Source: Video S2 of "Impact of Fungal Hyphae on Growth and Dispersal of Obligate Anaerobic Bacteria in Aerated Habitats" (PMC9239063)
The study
The authors grow the aerobic filamentous fungus Coprinopsis cinerea (strain AmutBmut) in small microcosms under laboratory air, map oxygen around it, and test how its presence affects the obligate anaerobic, spore-forming soil bacterium Clostridium acetobutylicum (DSM 792).

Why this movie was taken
It is the spore experiment. A dilute suspension of C. acetobutylicum spores was placed on a 1-mm-thick SM824 agarose pad about 3 mm from the fungal inoculum, and the microcosm was kept at 30°C in the dark under air for 24 h before imaging. Single-panel phase-contrast microscopy, greyscale, no fluorescent marker; dormant spores look bright in phase contrast. One image every 20 min for 36 h at 30°C. The printed clock gives hours and runs from 24.00 to 59.97 h (time zero appears to be the start of incubation). Scale bar 20 µm. The bright body at lower left in the first frame matches the paper's description of a dormant spore; the paper does not identify the darker object at right.

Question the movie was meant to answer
What, if anything, happens to C. acetobutylicum spores on an air-exposed pad shared with C. cinerea, and when?

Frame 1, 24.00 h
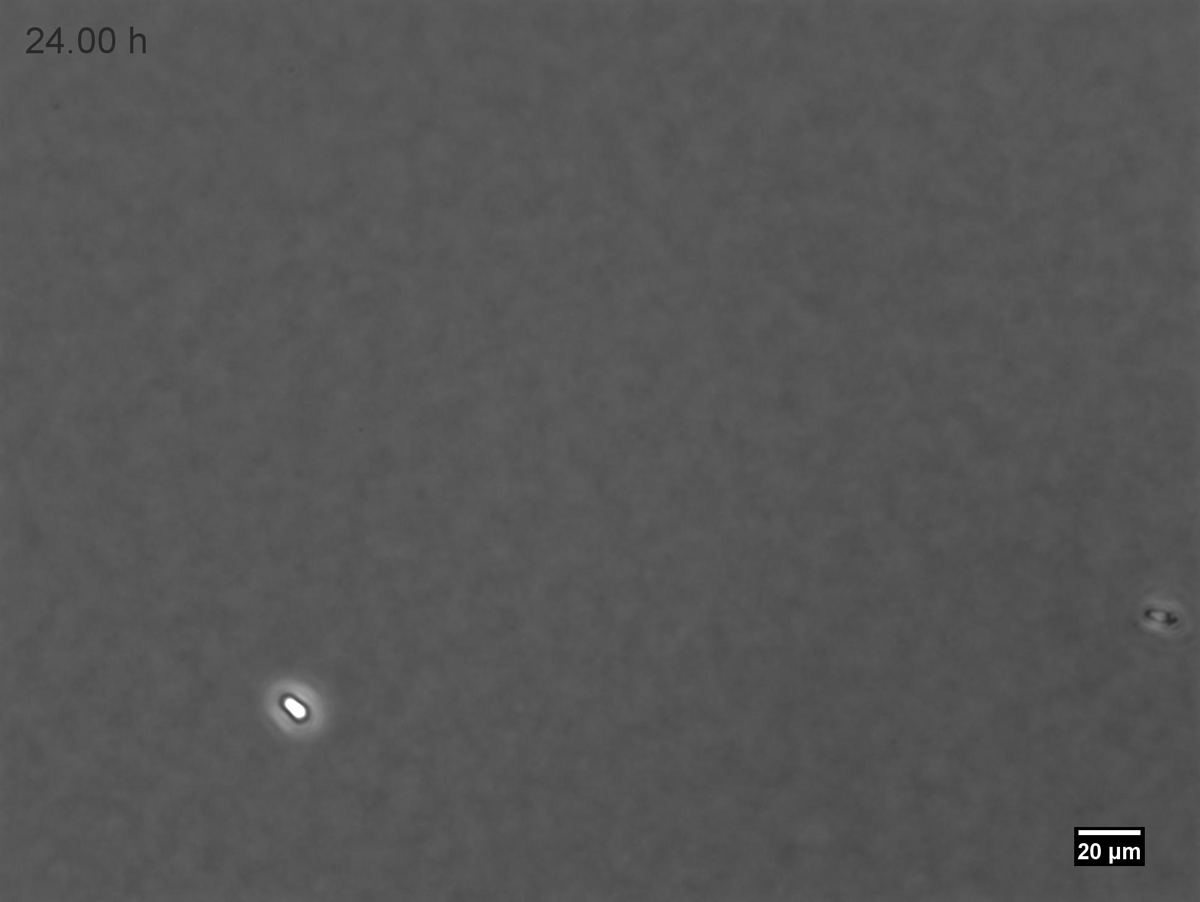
A *Clostridium acetobutylicum* spore is sitting dormant on an air-exposed agarose pad, 24 h into its incubation with *Coprinopsis cinerea*. In spores of this type, a core kept dry and loaded with calcium dipicolinate, inside a peptidoglycan cortex and protein coat, is highly refractile. Strain DSM 792 carries comparatively little dipicolinate and calcium, and the amount varies between its spores (PMC5104732), but the intensely bright body still indicates a core that has not rehydrated. At the printed scale the bright core alone measures about 7 by 4 µm, whereas DSM 792 spores are about 0.9 µm wide (PMC5104732), so glare may enlarge it or the scale bar may be too large.

Dormant spores survive oxygen, but the vegetative cells are obligate fermenters that cannot sustain growth in air. Germination normally begins when nutrients trigger dipicolinate release and cortex breakdown; water enters, the core turns phase-dark, and a rod grows out if conditions allow. The fungus is the opposite partner: its hyphae respire aerobically, and could draw oxygen down locally faster than it diffuses in from the air. The experiment asks whether this permits germination and growth, and when.

No hyphae or vegetative rods are visible yet, so the fungus, inoculated about 3 mm away, has not visibly reached this area. Local oxygen cannot be read from this image. The darker object may be a germinated spore, an empty coat or debris; one frame cannot decide.

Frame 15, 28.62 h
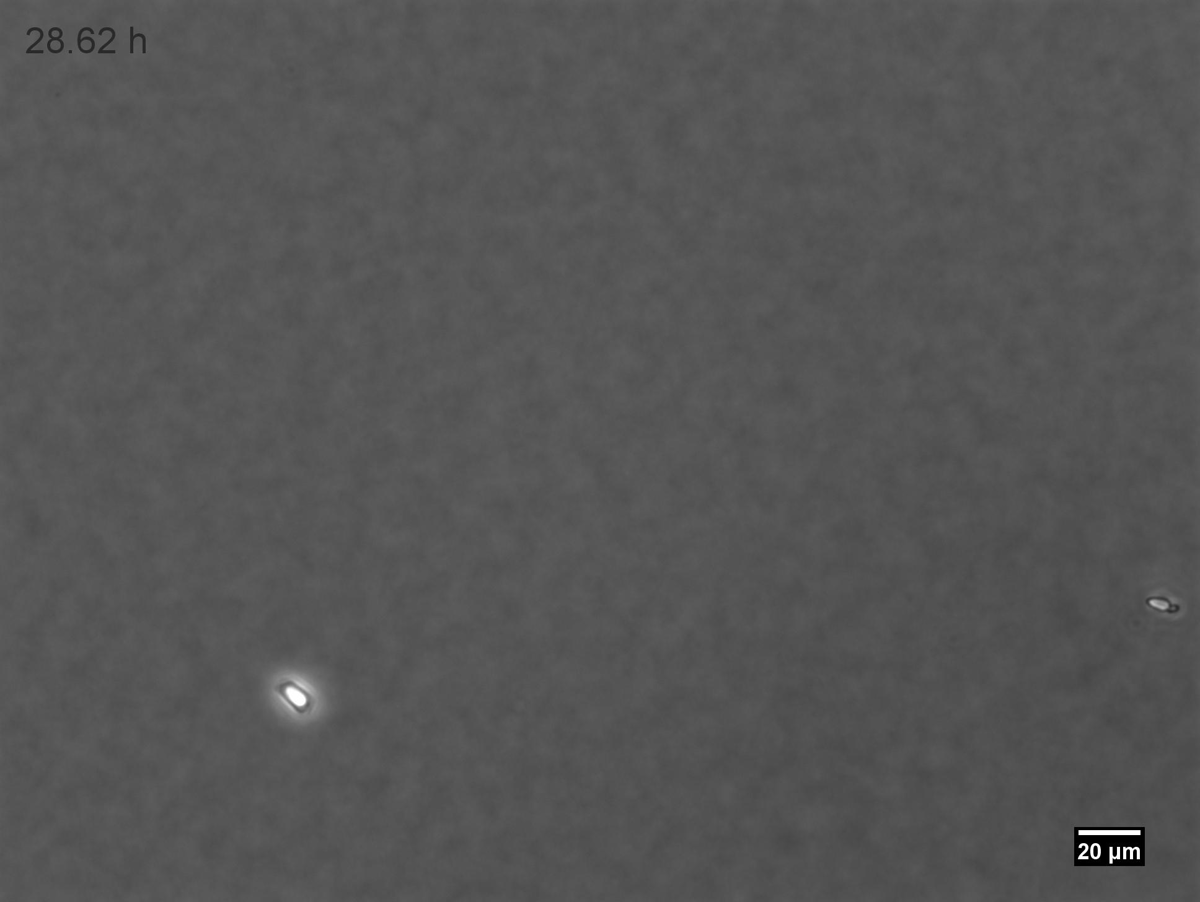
The spore stays dormant: over 4.6 h its core remains intensely refractile, with no phase-dark transition and no rod growing out. Once a clostridial spore is committed, dipicolinate release and core hydration usually take minutes to an hour or so, so a germination in this interval should have shown as lasting darkening. The core has probably kept its dipicolinate and stayed too dry for metabolism. Its slightly altered outline fits a gradual focus shift, since the second object changes over the same period.

That second object now shows a pale centre inside a dark rim, with a small dark knob at one end. Germination would darken a spore, so this is not evidence for it; the earlier dark look was probably at least partly focus, and its identity remains open.

No hyphae have entered the field. Continued dormancy is consistent with oxygen still being too high, but missing germinants or a slow-germinating spore would look the same.

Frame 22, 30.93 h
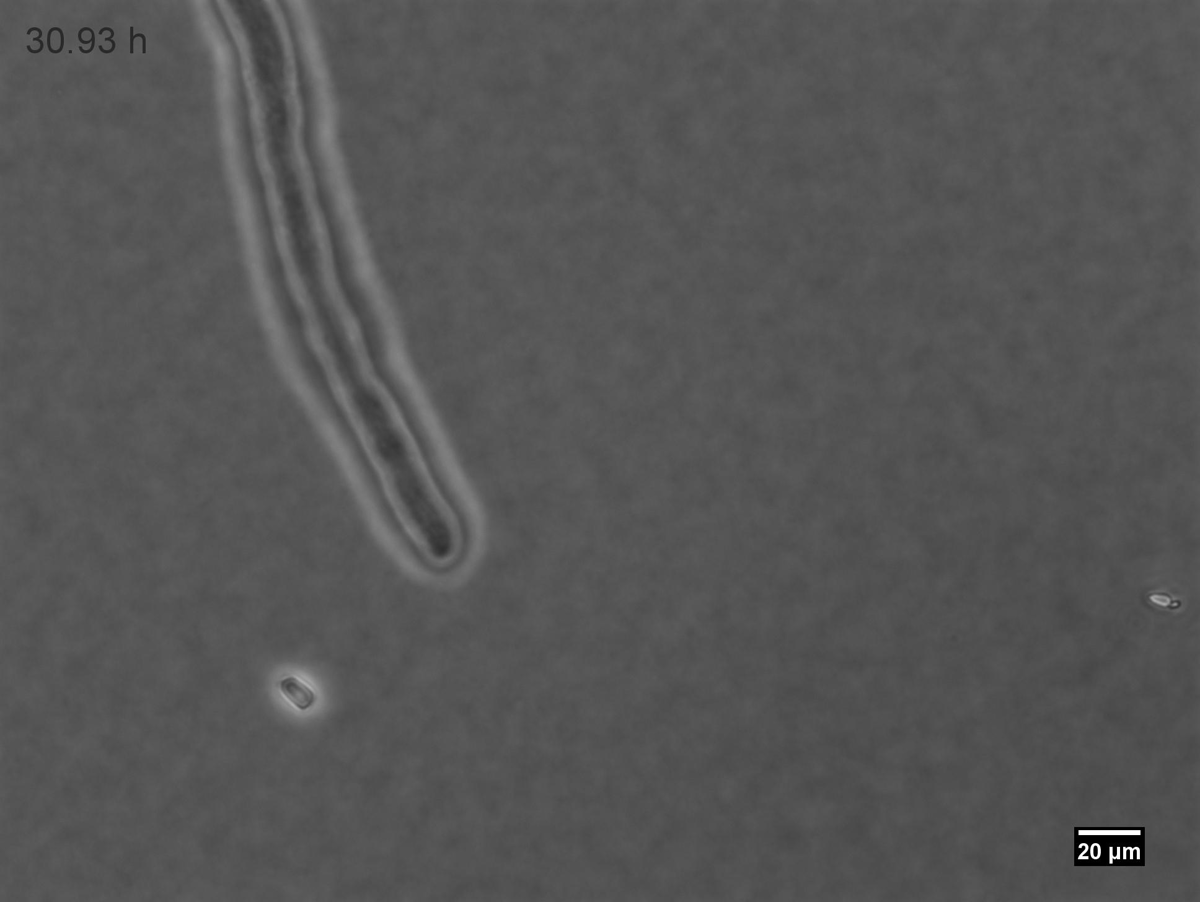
*Coprinopsis* has now reached the spore's neighbourhood: a single leading hypha has crossed at least 190 µm of bare agar by the bar in one 20-min interval, its rounded tip stopping about 65 µm from the spore. If this is all tip growth, it means at least 9 µm/min at that scale, fast for a fungus; part of the hypha may have grown out of focus and then settled onto the pad, or the bar may be too large. Tip extension needs a steady supply of wall-building vesicles from the mycelium behind, usually powered by respiration, so this hypha probably brings an oxygen sink close to the spore.

The spore loses its brilliant core within the same 20 min, leaving a grey interior inside a dark outline. Dipicolinate release and core hydration would do this, and the second object looks the same before and after, so a focus jump is unlikely; a disturbed liquid film remains possible. From about 29 h the brightest part of the core had been shrinking, but the light from the spore as a whole did not fall until this step. That earlier change fits focus drift, or the slow early leak of dipicolinate seen in *C. sporogenes* (PMC5661016). Lasting darkness or an emerging rod would support germination. The decisive loss and the hypha's arrival share one interval, so their order is unresolved, and coincidence does not show that the hypha triggered it.

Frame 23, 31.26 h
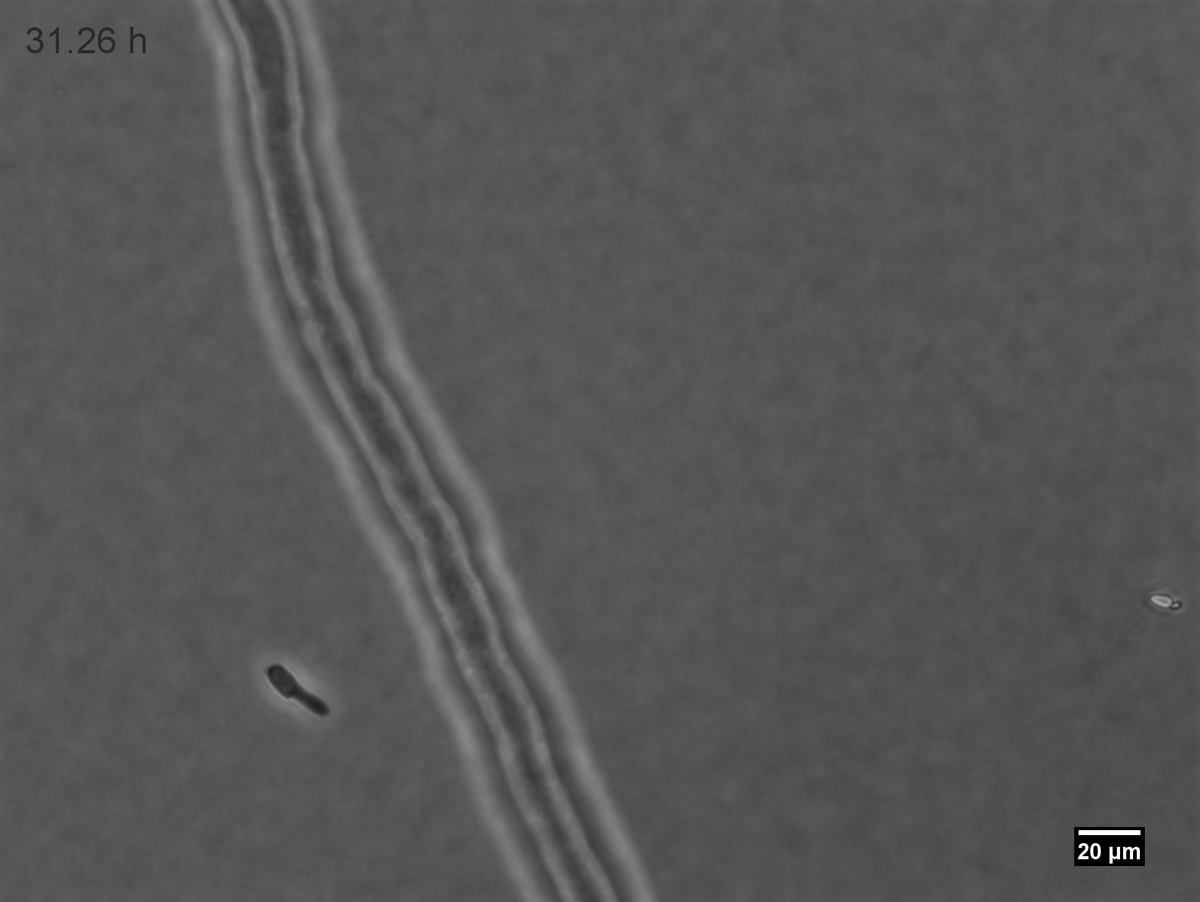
The spore has germinated and is growing out: its body is now fully phase-dark, and a narrower dark rod has emerged from the end nearest the hypha. The unchanged second object argues against focus drift, so the sudden loss of brightness 20 min earlier was probably dipicolinate loss and core hydration. The rod probably formed after cortex breakdown, when renewed metabolism let the cell swell and push out of the coat; the slim neck fits a cell leaving through an opening at one spore pole, as in *C. sporogenes* (PMC4521118). The broad part is probably the spore shell, perhaps still holding part of the cell.

The hypha has run past and out of view, at least 120 µm by the bar. However, a body about 11 µm long, a rod about 4 µm thick and a hypha about 14 µm wide are several times too large: in the study's swimming movie, rods of this species are roughly 0.7 µm wide at its own scale. The bar here is therefore probably about fivefold too large. The spore would then be 2 to 2.5 µm long, a cell of similar length could slip out of it within 20 min, and the hypha would extend at about 1 to 2 µm/min.

Outgrowth beside fungus fits respiratory oxygen removal, but oxygen is unmeasured here. Mycelium outside the field may already have changed conditions, or germination may have started independently of this hypha.

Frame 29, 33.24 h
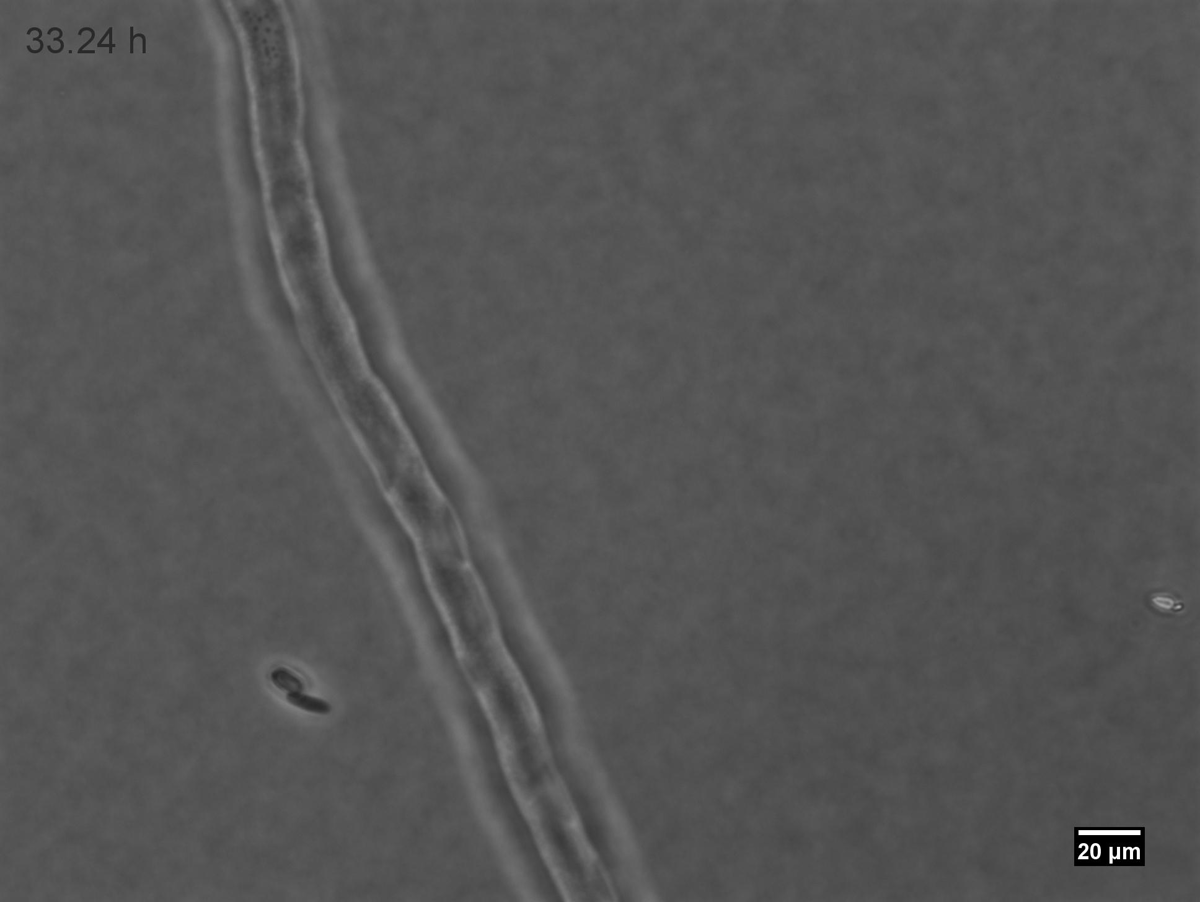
The newly emerged *Clostridium* cell has moved aside from its spore shell and then stalled. Within the first 20 min the rod shifts from lying end-on to lying beside the shell, still touching it. The shell is now partly pale, as if some of its contents have left, though a dark patch remains. Slipping out, or hinging on a torn coat, would explain this.

For the next 1.6 h the rod keeps nearly the same length and does not divide, so the earlier outgrowth has not yet become sustained growth. It may be in a lag while it rebuilds its metabolism, or residual oxygen may be holding it back. It stays phase-dark with no obvious lysis, but that does not prove it is alive.

The hypha stays in place while its interior becomes patchy, with pale compartments and granules. This fits vacuoles filling an ageing segment as cytoplasm moves toward the tip, although focus contributes. A vacuolated hypha may respire less, but its oxygen uptake is not visible here.

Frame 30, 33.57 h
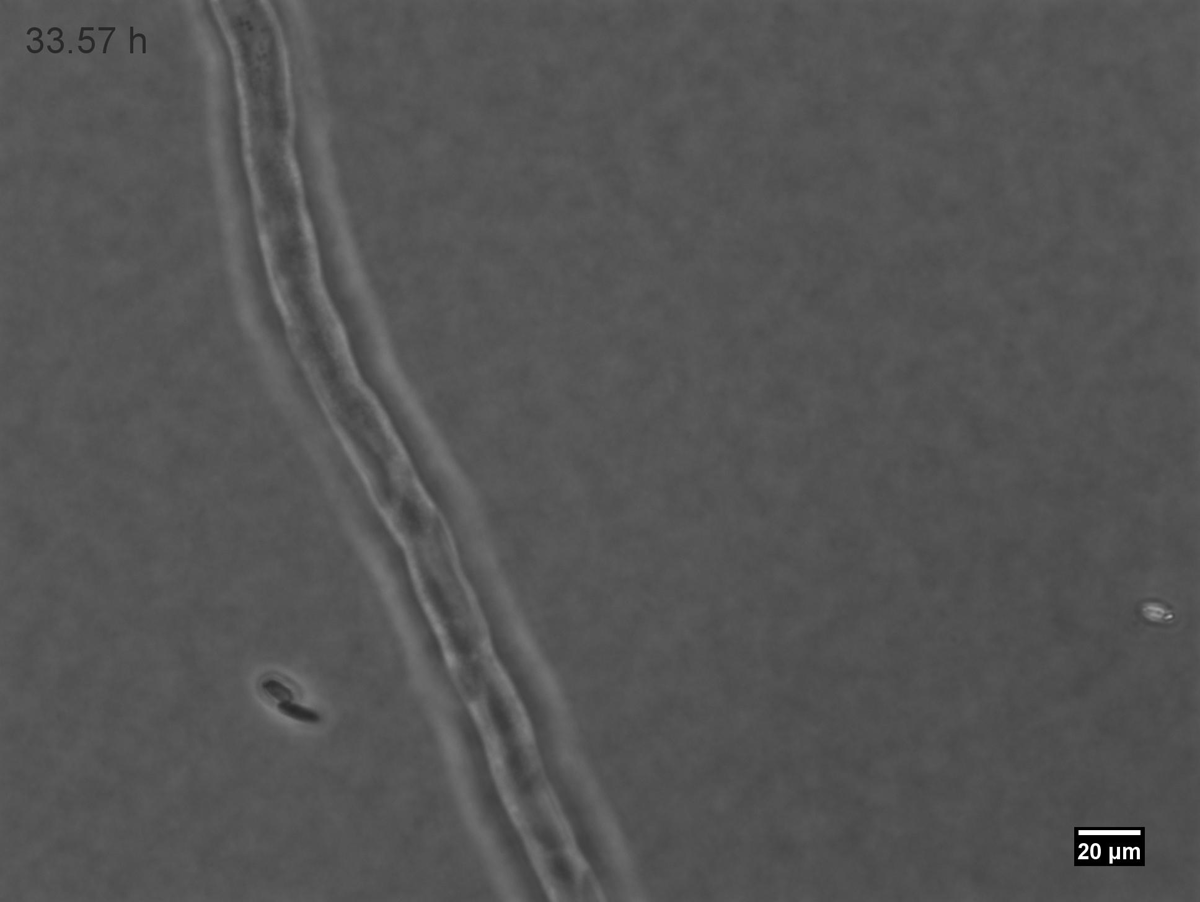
The *Clostridium* cell remains stalled: over these 20 min the rod neither lengthens nor divides, and it still touches its spore shell at the same angle. Rod, shell, hypha and the second object all shift together by a similar small amount, so the pad or stage moved and the cell did not swim. The rod stays evenly phase-dark, which argues against gross lysis but cannot separate a living cell in lag from one arrested by oxygen or lacking nutrients.

The hypha's interior is still being rearranged. A pale boundary that crossed it beside the bacterium is no longer distinct, and pale and dark patches now lie differently farther along, while its width and course hold. Vacuoles changing shape, or cytoplasm streaming around them, would do this, and would suggest a segment that is still active. However, the second object's appearance also changes, so focus may contribute, and whether this segment is still consuming oxygen remains unknown.

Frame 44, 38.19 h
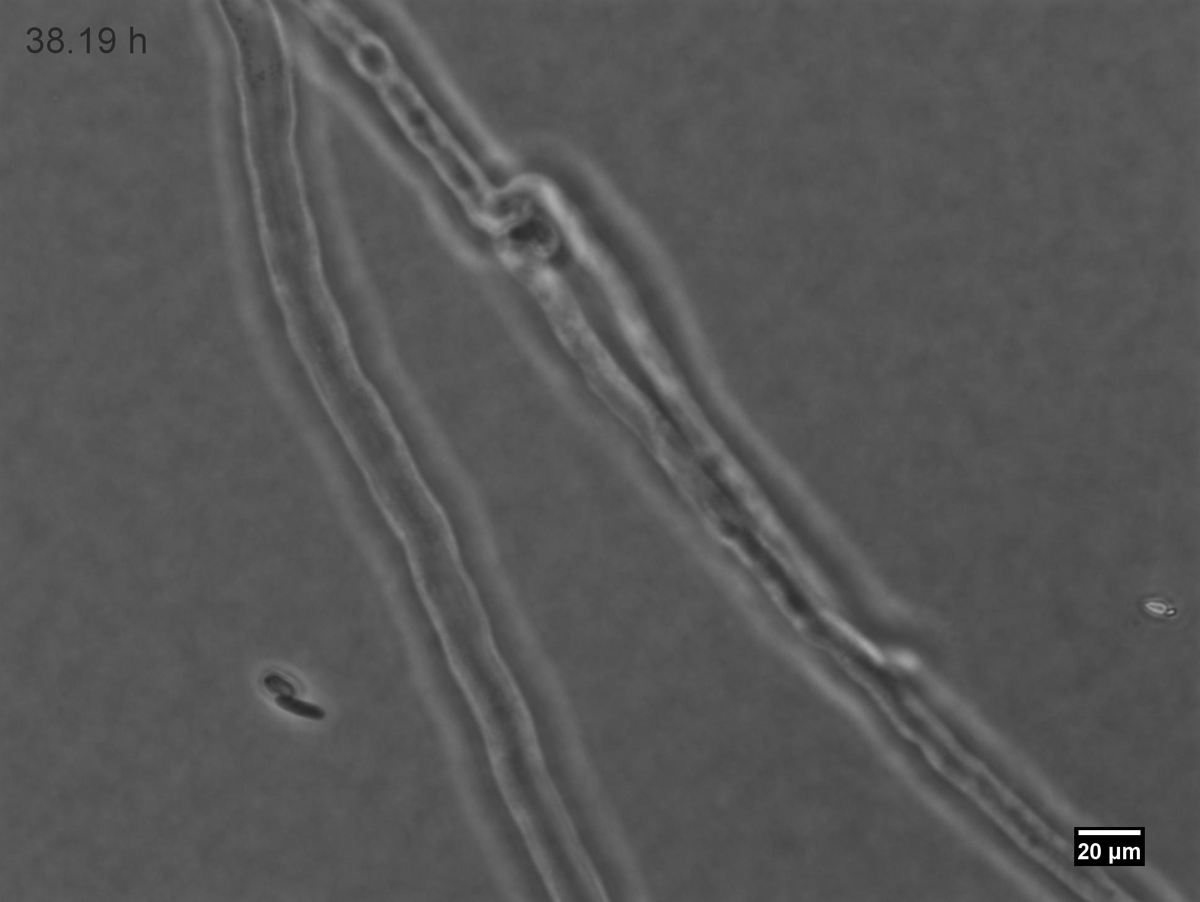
*Coprinopsis* is building up its mycelium here while the *Clostridium* cell begins to lengthen very slowly. A second hypha enters after 35.2 h and runs at least 260 µm by the bar within 40 min, which makes the first hypha's comparable speed more believable as tip growth. By 36.5 h a rounded outgrowth has formed on its flank, and a branch then creeps forward along the parent, probably reaching a pale knob about 90 µm farther on in the last 40 min. The hooked base may be a clamp cell at a septum, since AmutBmut forms clamps without mating, but an ordinary branch that curls is also possible.

The first hypha's interior becomes nearly uniform, which fits large vacuoles merging.

The rod still touches its shell and has not divided, but it grows from about 14 to 17 µm by the bar, roughly 20%, while its width and the shell's length stay the same. At this pace a doubling would take more than 15 h. The cell is therefore alive and adding wall and cytoplasm, held back rather than killed; lingering oxygen, damage under repair or nutrient limitation remain possible. The growth accompanies added hyphae that should increase oxygen demand, but the timing alone cannot show the cause.

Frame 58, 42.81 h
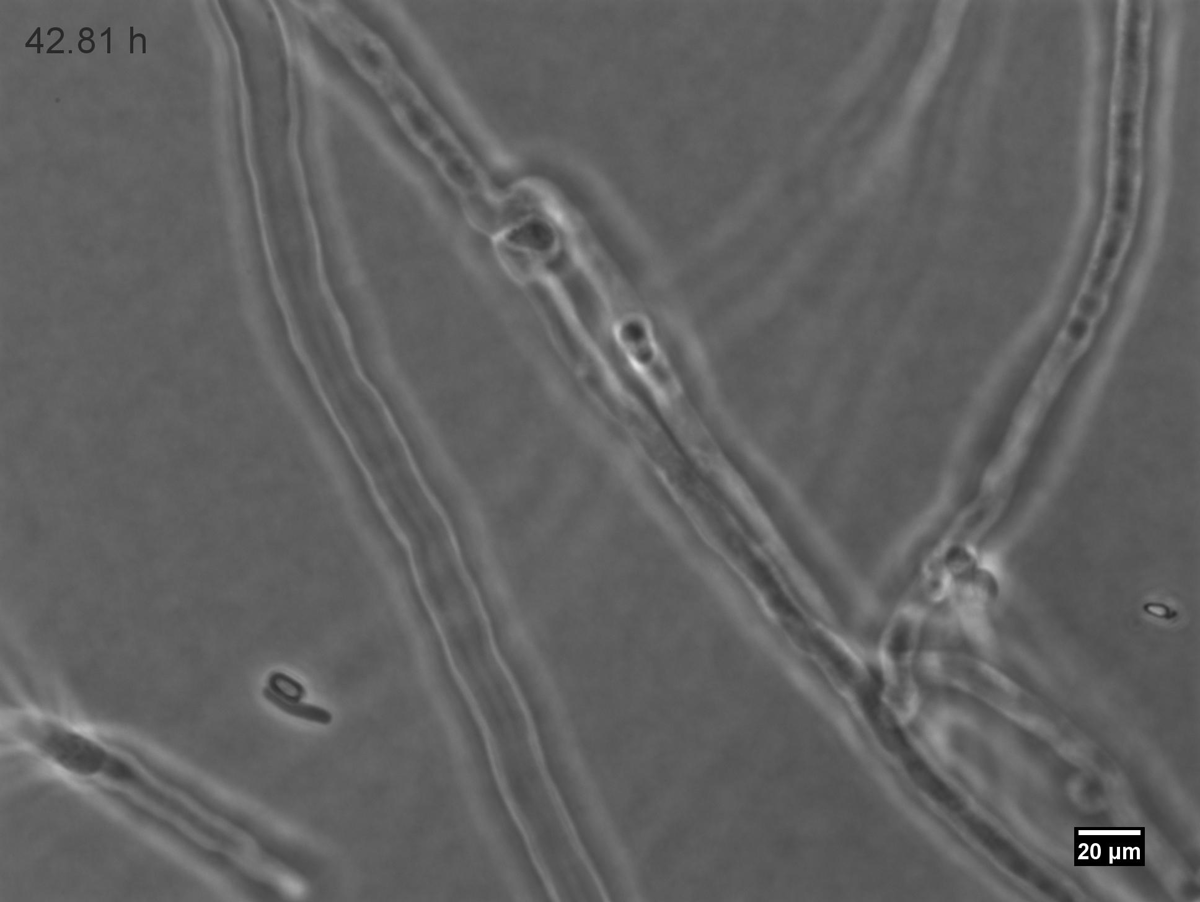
*Coprinopsis* keeps thickening its mycelium around the *Clostridium* cell, and the cell's elongation becomes plain. The branch on the second hypha bows away from its parent, and a third hypha enters by 38.85 h and reaches them within the next hour. It shows no clear continuation beyond, so it may have stopped there, fused with the parent or turned along it. Fusion would link cytoplasm into a shared network, but no open bridge is visible. Rounded outgrowths then form on the branch and on the newcomer; they could be branch initials or clamp cells, and the newcomer's irregular cluster could also include leaked cytoplasm. A blurred hypha by 40.8 h probably lies above the pad, and another, by 42.81 h, runs within about 45 µm of the bacterium.

The spore shell is now pale inside a dark rim, as an empty coat would look. The rod pushes back along it, lengthening from about 17 to 24 µm by the bar, roughly 40%, while the shell keeps its size. That is a doubling time near 10 h, faster than before but still slow for this species. The cell has not clearly divided. Quickening growth as hyphae accumulate fits a gradual fall in oxygen, though slow repair would look similar.

